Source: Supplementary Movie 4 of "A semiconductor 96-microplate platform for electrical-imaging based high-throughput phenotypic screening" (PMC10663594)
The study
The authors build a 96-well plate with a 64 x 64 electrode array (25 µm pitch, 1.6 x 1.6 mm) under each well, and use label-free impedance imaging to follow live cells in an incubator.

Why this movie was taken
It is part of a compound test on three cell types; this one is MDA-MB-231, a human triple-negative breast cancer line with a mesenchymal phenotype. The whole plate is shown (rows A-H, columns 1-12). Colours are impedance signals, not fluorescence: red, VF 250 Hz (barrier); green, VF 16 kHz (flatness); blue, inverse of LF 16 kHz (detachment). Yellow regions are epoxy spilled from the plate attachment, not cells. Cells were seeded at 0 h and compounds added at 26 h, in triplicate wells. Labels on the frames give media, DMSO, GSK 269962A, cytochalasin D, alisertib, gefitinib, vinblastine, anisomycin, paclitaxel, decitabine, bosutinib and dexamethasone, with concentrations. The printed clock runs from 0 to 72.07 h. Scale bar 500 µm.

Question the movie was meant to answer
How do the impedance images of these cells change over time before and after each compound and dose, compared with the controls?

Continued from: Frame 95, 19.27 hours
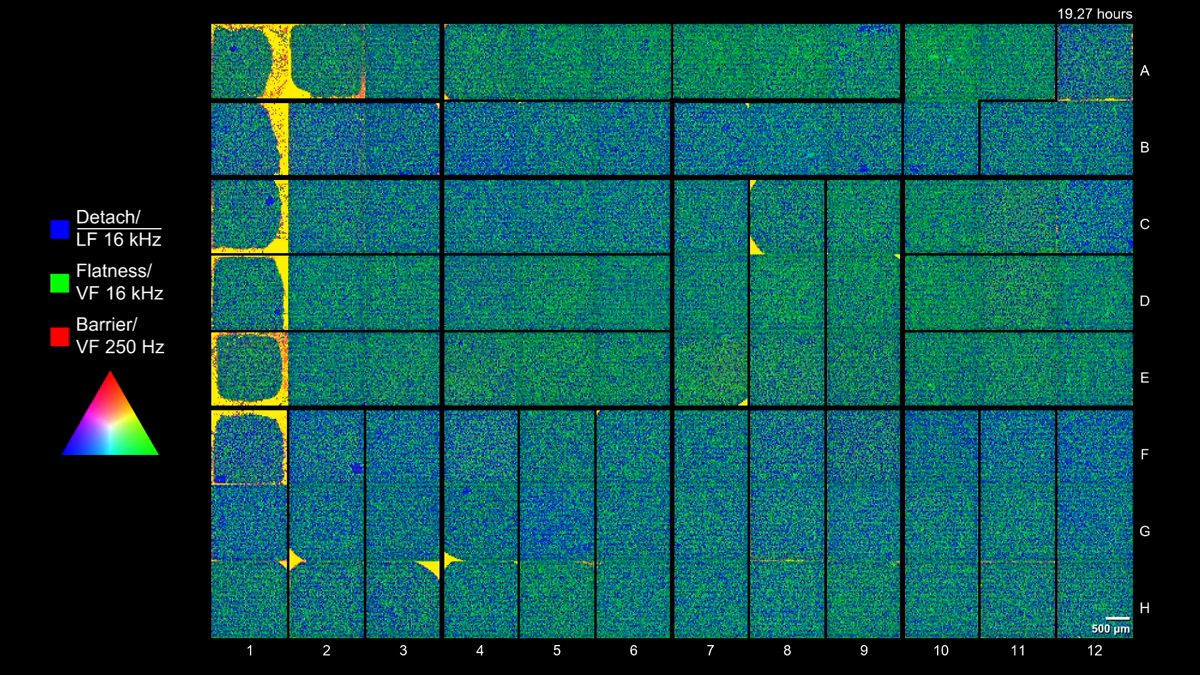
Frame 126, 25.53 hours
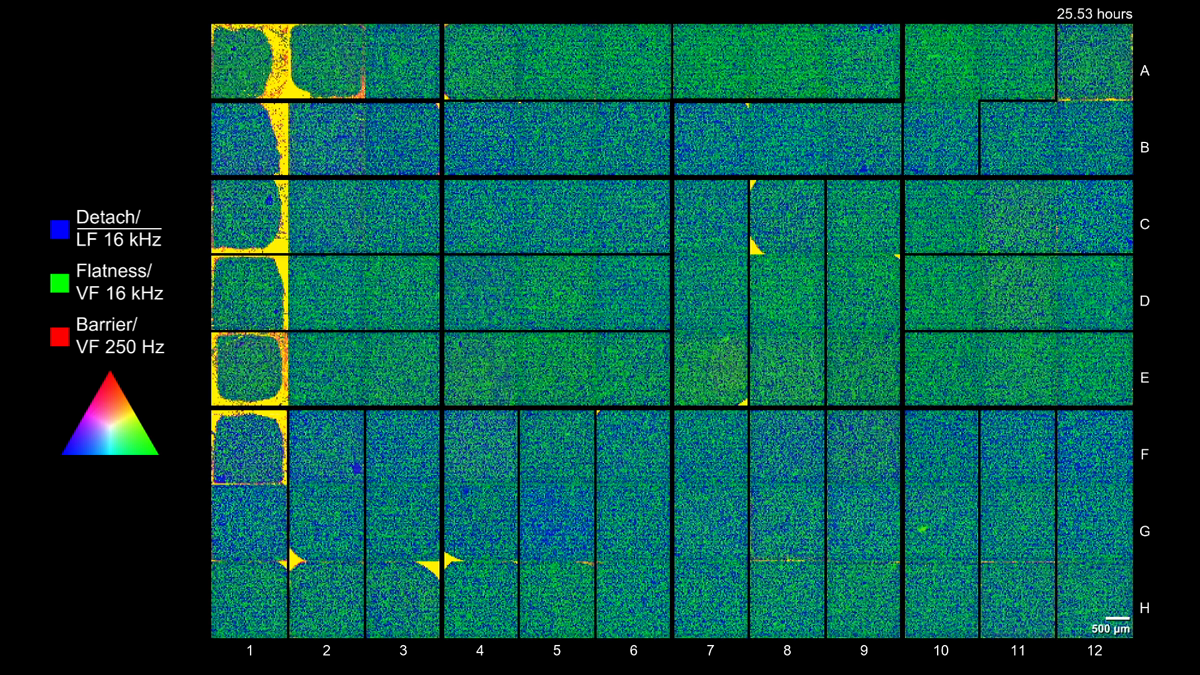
MDA-MB-231 cells approach dosing at 26 h as a motile population that is still slowly gaining coverage. Flatness rises by about 5% in nearly every well from 19.27 to 25.53 h as detachment signal falls, with the fine mosaic kept. The gain is largest in A12 and is also clear in E10-E12 and C12. Cells spreading further, with some division, could both explain this; whole-well images cannot separate them. Row B and parts of F-G still carry more detachment signal than A or D-E, so seeding differences are softened, not erased.

A6 and H8 finish closing and A9 shrinks further, while the B10 and F2 islands hold their size. At the rate seen in E4, both should have narrowed visibly, so gap closure probably varies with local cell density or surface condition.

A compact spot of flatness and barrier builds up in G10 from about 20 h and strengthens until about 24 h. This gradual growth suggests a tightening cell cluster more than a bubble.

Barrier stays low outside the tinted wells. Because coverage is still rising, each compound well is best compared with its own pre-dose state as well as with DMSO.

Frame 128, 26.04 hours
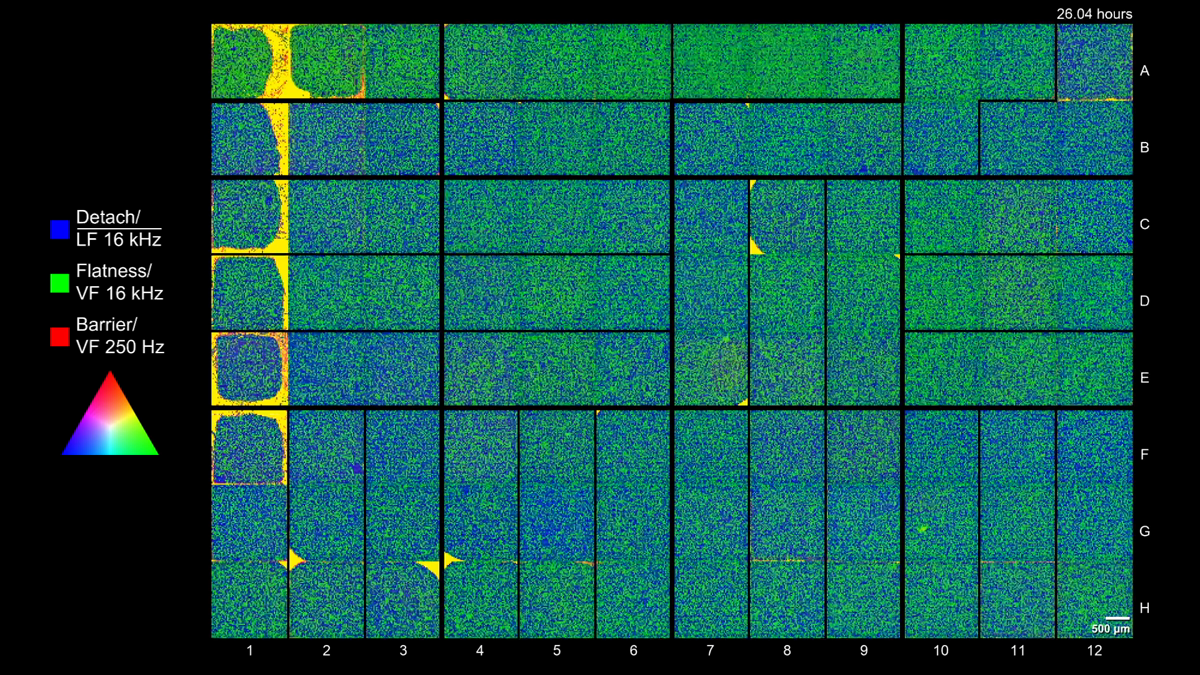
MDA-MB-231 cells, or the medium around them, react abruptly across the whole plate as the clock reaches 26.04 h, when dosing is due. Barrier signal, low until now, roughly doubles on covered electrodes in every well within half an hour. Weak mesenchymal junctions could hardly tighten everywhere at once, and an A549 plate from the same study shows the same kind of plate-wide jump at dosing. Handling, through temperature or a change of medium, is the likeliest cause.

Against that shared jump, A1-A3 gain flatness and E1-E3 shift toward detachment signal, both strongly and up to their triplicate borders. E4-E9 shift weakly the same way as E1-E3, A4-A9 gain a little, and A12 loses some flatness. Borders that match triplicates suggest that what was added to each group matters, while the row trend suggests position matters too.

The change is too fast for division or altered transcription. Altered actin or myosin tension could resize footprints this quickly, but so could a local change of temperature or medium, so no mechanism is established until the shifts persist. Slower-acting drugs cannot yet be judged.

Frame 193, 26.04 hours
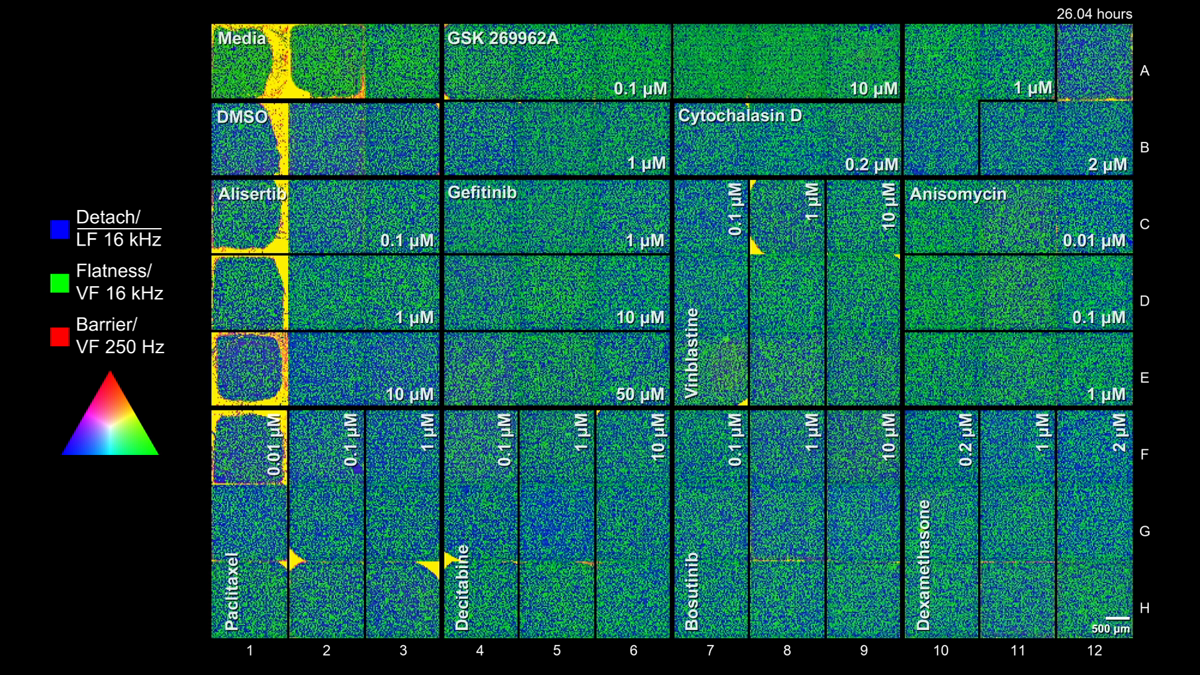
MDA-MB-231 cells do not visibly change here: the clock stays at 26.04 h and the impedance pattern holds while the treatment map appears. The map does test my last reading.

The strongest flatness gain belongs to A1-A3, which hold only media, so it cannot be a drug effect and must come from handling, fresh medium or position. The GSK 269962A wells gain far less, and by similar amounts at 0.1 µM (A4-A6), 1 µM (B4-B6) and 10 µM (A7-A9), so ROCK inhibition has no visible effect yet.

E1-E3 hold 10 µM alisertib. Blocking Aurora A should act mainly as cells reach mitosis, so a loss of footprint within half an hour more probably reflects dispensing, an off-target effect or a measurement shift. The weaker losses in E4-E9 include 50 µM gefitinib and vinblastine wells, so row position may also contribute.

The cytochalasin D wells show no dose-graded collapse yet. A10-A12, at 1 and 2 µM, gain some detachment signal, but B10-B12, at the same doses, change little. Persistence relative to DMSO (B1-B3) and each well's own baseline will decide.

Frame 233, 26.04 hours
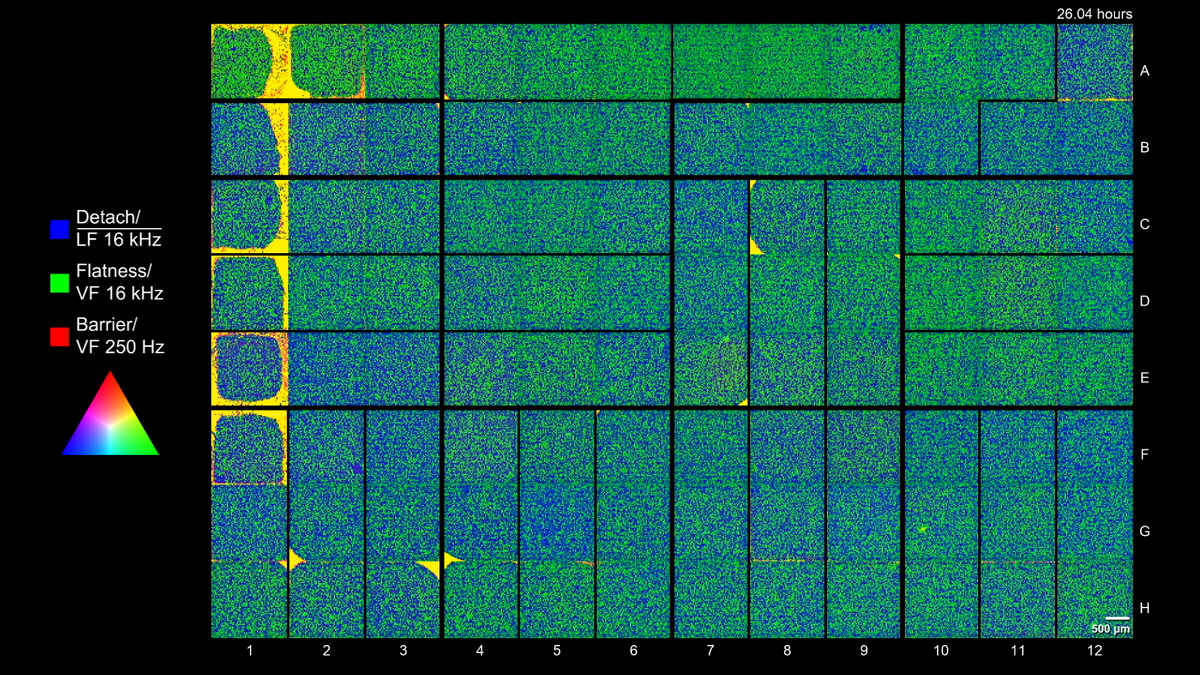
MDA-MB-231 cells show no new response here: the clock stays at 26.04 h and the flatness, detachment and barrier patterns hold, so this is still the same moment, at about the time of dosing. The slightly crisper mosaic is the held picture being redrawn, not cells retracting.

The unobstructed wells show why absolute levels mislead. The 1 µM GSK 269962A wells, B4-B6, carry more detachment signal than the 0.1 and 10 µM wells in row A, yet row B was already poorer in flatness before dosing and B4-B6 have gained about as much as the others. A dose order read from this picture alone would mainly report seeding density or plate position.

The compact flatness spot in G10 is still present, so it is a persistent cluster or bubble rather than a momentary event. Only later time points can separate sustained drug effects from handling.

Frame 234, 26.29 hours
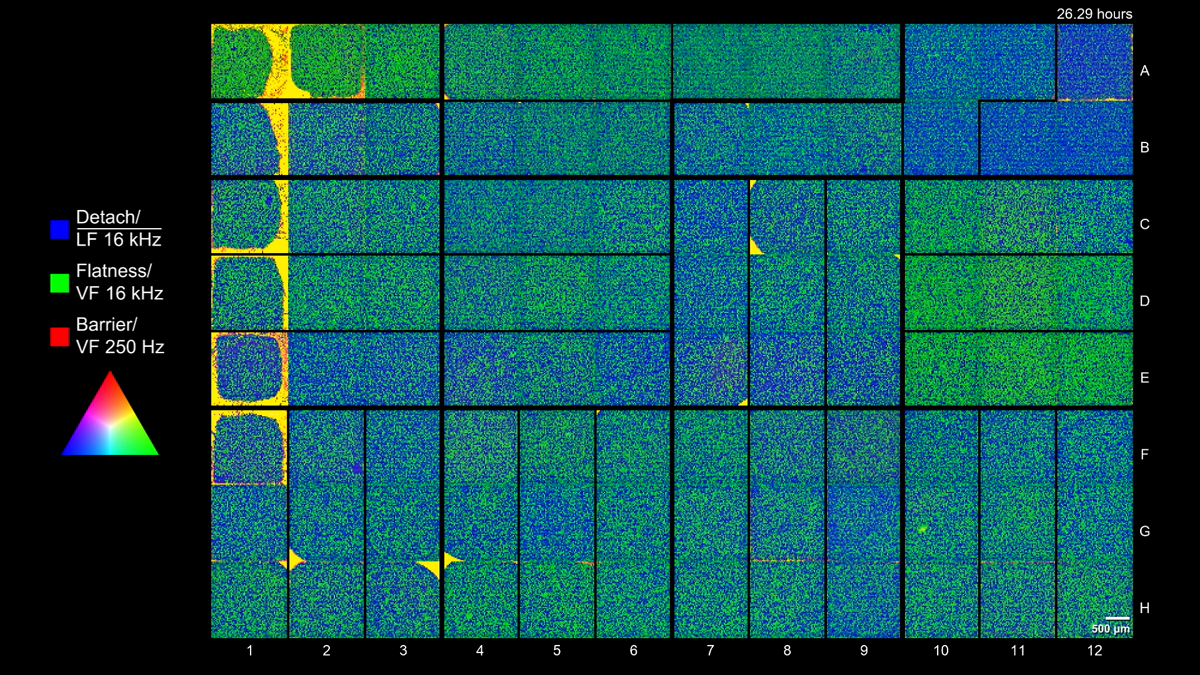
MDA-MB-231 cells in the cytochalasin D wells are now rapidly losing their spread shape, within one 15-minute step. The 1 µM wells (A10-A11, B10) and the 2 µM wells (B11-B12, A12) lose similar shares, about 20-30% of their flatness signal, while the 0.2 µM wells B7-B9 lose about 7% and DMSO B1-B3 about 1%. This supports barbed-end capping stopping actin assembly, after which lamellae retract, with the effect already near its maximum at 1 µM. The cells may still be tethered by thin arms, since detachment signal does not prove they have come off.

D10-E12, with 0.1 and 1 µM anisomycin, move the opposite way and gain flatness, while 0.01 µM (C10-C12) hardly changes. Fast stress-kinase signalling could reshape adhesion, but that is a guess.

Vinblastine wells C7-E9 lose flatness at all doses, most in row E, possibly through RhoA-driven contraction as microtubules fall apart. Bosutinib at 10 µM (F9-H9) also starts to fall, which would suit Src-dependent adhesion signalling.

GSK 269962A at 10 µM (A7-A9) drops below its pre-dose level, and the lower doses drop less, so ROCK-inhibited cells are losing footprint or thickness contrast, not flattening.

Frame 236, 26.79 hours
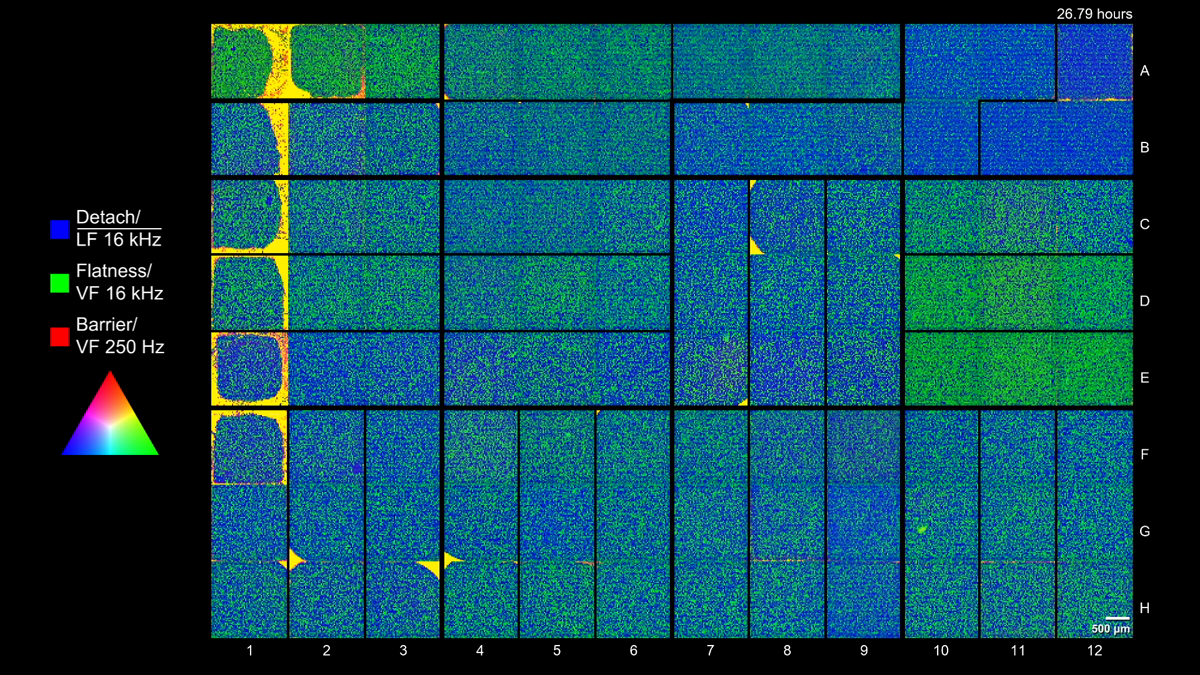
MDA-MB-231 cells keep retracting under cytochalasin D. By 26.79 h the 1 and 2 µM wells have both lost about 35-40% of their flatness since 26.04 h, and 0.2 µM (B7-B9) about 22%. Slower loss at the lowest dose fits fewer capped barbed ends, leaving some actin assembly to support lamellae for longer. DMSO wells lose about 6% and many other wells around 10% in the same time, so part of every decline is recovery from handling; the barrier rise seen at dosing is fading as well.

Vinblastine cells (C7-E9) show separate flatness spots with more detachment signal between them. Cells drawing in their edges would do this, perhaps as GEF-H1 released from microtubules activates RhoA. The three doses look alike, and row E has already reached its lowest point while row C is still falling.

Anisomycin at 1 µM (E10-E12) stays flat and becomes more uniform, 0.1 µM (D10-D12) holds and 0.01 µM (C10-C12) slips back, so the early flattening is dose-graded.

Footprint also keeps falling with 10 µM GSK 269962A (A7-A9), which could reflect collapse of tension-bearing adhesions, and with 10 µM bosutinib (F9-H9).

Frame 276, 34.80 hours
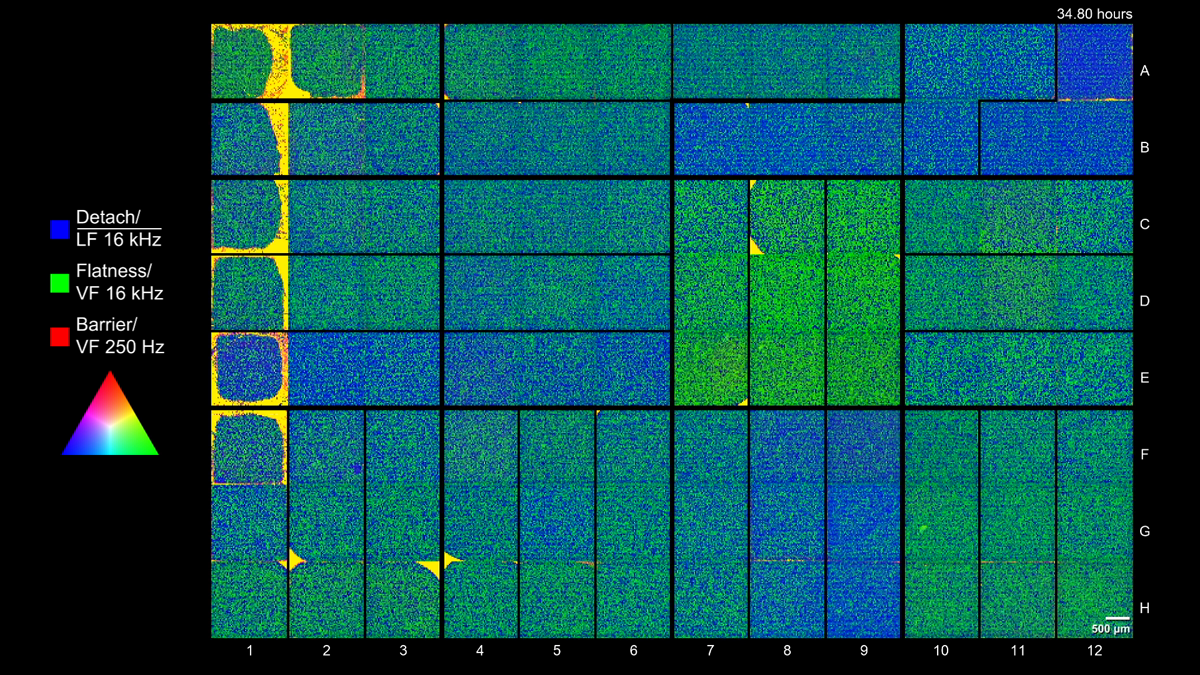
MDA-MB-231 cells under vinblastine (C7-E9) reverse their early retraction and flatten strongly. Flatness is rising by about 27.3 h, climbs fastest until about 30 h and levels off near 32 h. Without microtubules, cells may lose their elongated polarity and spread in all directions, while RhoA signalling builds adhesions. Mitotic arrest should mainly round cells up, so it does not explain the rise. The 0.1 µM column lags slightly, but row C lags too, so position matters.

Alisertib at 10 µM (E1-E3) falls further to about 28 h and stays roughly a quarter below its pre-dose level, so the shift at dosing was lasting. Mitotic failure cannot act this fast.

Anisomycin at 1 µM loses its early flatness within about four hours and keeps sinking; 0.1 µM loses less. An acute stress response may be adapting, or adhesion proteins may run down as translation stops.

Cytochalasin D cells at 1 µM begin respreading, B11-B12 more weakly; A12 and the 0.2 µM wells do not.

Dexamethasone cells (F10-H12) gain flatness over hours, a delay that suits transcription. Bosutinib at 1 and 10 µM loses coverage. GSK 269962A at 10 µM bottoms near 30 h, then starts to recover.

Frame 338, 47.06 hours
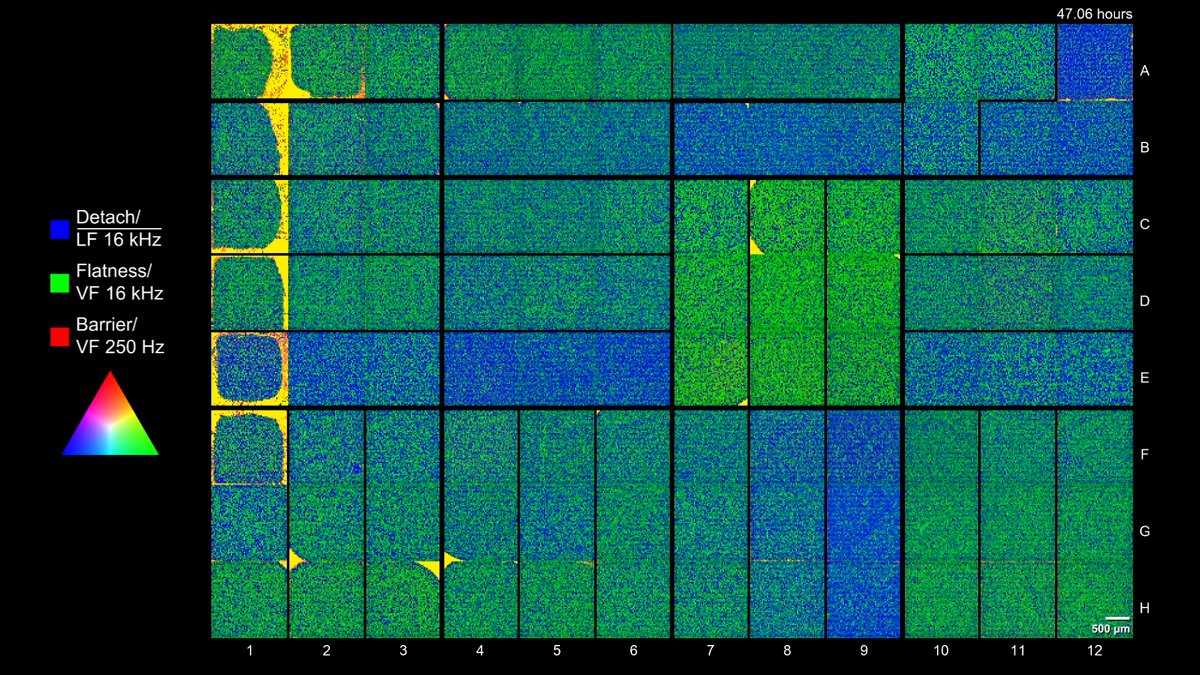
MDA-MB-231 cells with 50 µM gefitinib (E4-E6) slowly lose their footprint and by 47 h are mostly detachment signal, while 1 and 10 µM hold or recover slightly, as DMSO does. They had dropped in the first hour after dosing and then held until about 32 h, so this is a second, delayed loss. It suits lost survival and adhesion signalling or slow death better than direct cytoskeletal failure. In other work this line carries mutant KRAS and BRAF and tolerates EGFR block, so off-target toxicity is plausible.

Bosutinib at 10 µM (F9-H9) also deepens, while 1 µM recovers slightly, sharpening the dose grading. Anisomycin at 1 µM (E10-E12) sinks well below its pre-dose level and 0.1 µM slips a little, as expected if blocked translation starves cells of adhesion proteins.

Cytochalasin D cells at 1 µM respread strongly in A10, A11 and B10, and B11-B12 gain too. A12 gains only slightly, and B7-B9 at 0.2 µM stay low, so recovery does not follow dose.

Vinblastine wells stay flat and fill in slightly, about 21 h after dosing. Some cells may have slipped from mitosis into large flat cells, a guess. Barrier shows no general rise.

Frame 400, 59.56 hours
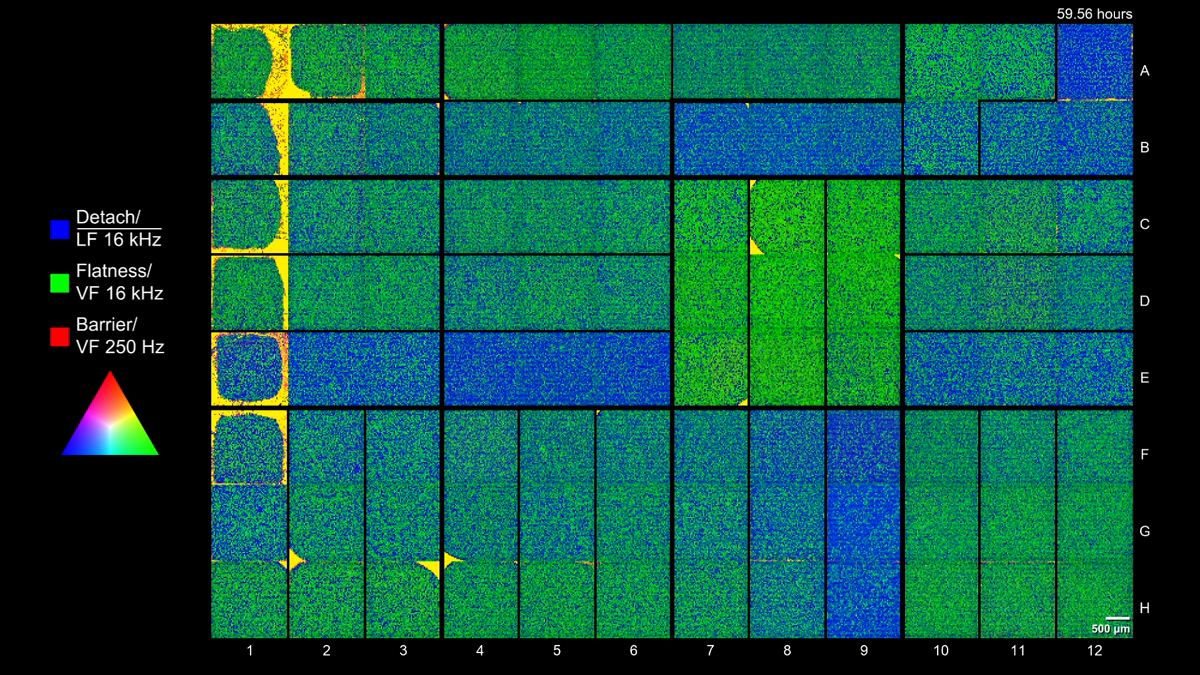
MDA-MB-231 cells are mostly holding the compound-specific states they had reached, while flatness drifts upward in most wells, including media. Vinblastine wells (C7-E9) share that rise most strongly, so their flat state is stable and still deepening, which fits remodelled adhesions better than a transient stress response. Dexamethasone wells also stay flat.

The depleted wells do not join the upward drift. Alisertib at 10 µM (E1-E3) stays about a quarter below its pre-dose level, much as it has since the first hours after dosing; E3 slips a little further. That course argues against successive failed mitoses as the main cause and suits early off-target loss of adhesion without recovery. Gefitinib at 50 µM and bosutinib at 10 µM also stay depleted.

Cytochalasin D at 1 µM is back at its pre-dose level in A10, A11 and B10, and B11-B12 keep recovering, but B7-B9 at 0.2 µM remain about a fifth below theirs. B10 lies in the same row beside them, so row position does not explain the difference, and simple drug depletion should have freed the lowest dose first. A12 remains collapsed although it shares its dose with B11-B12.

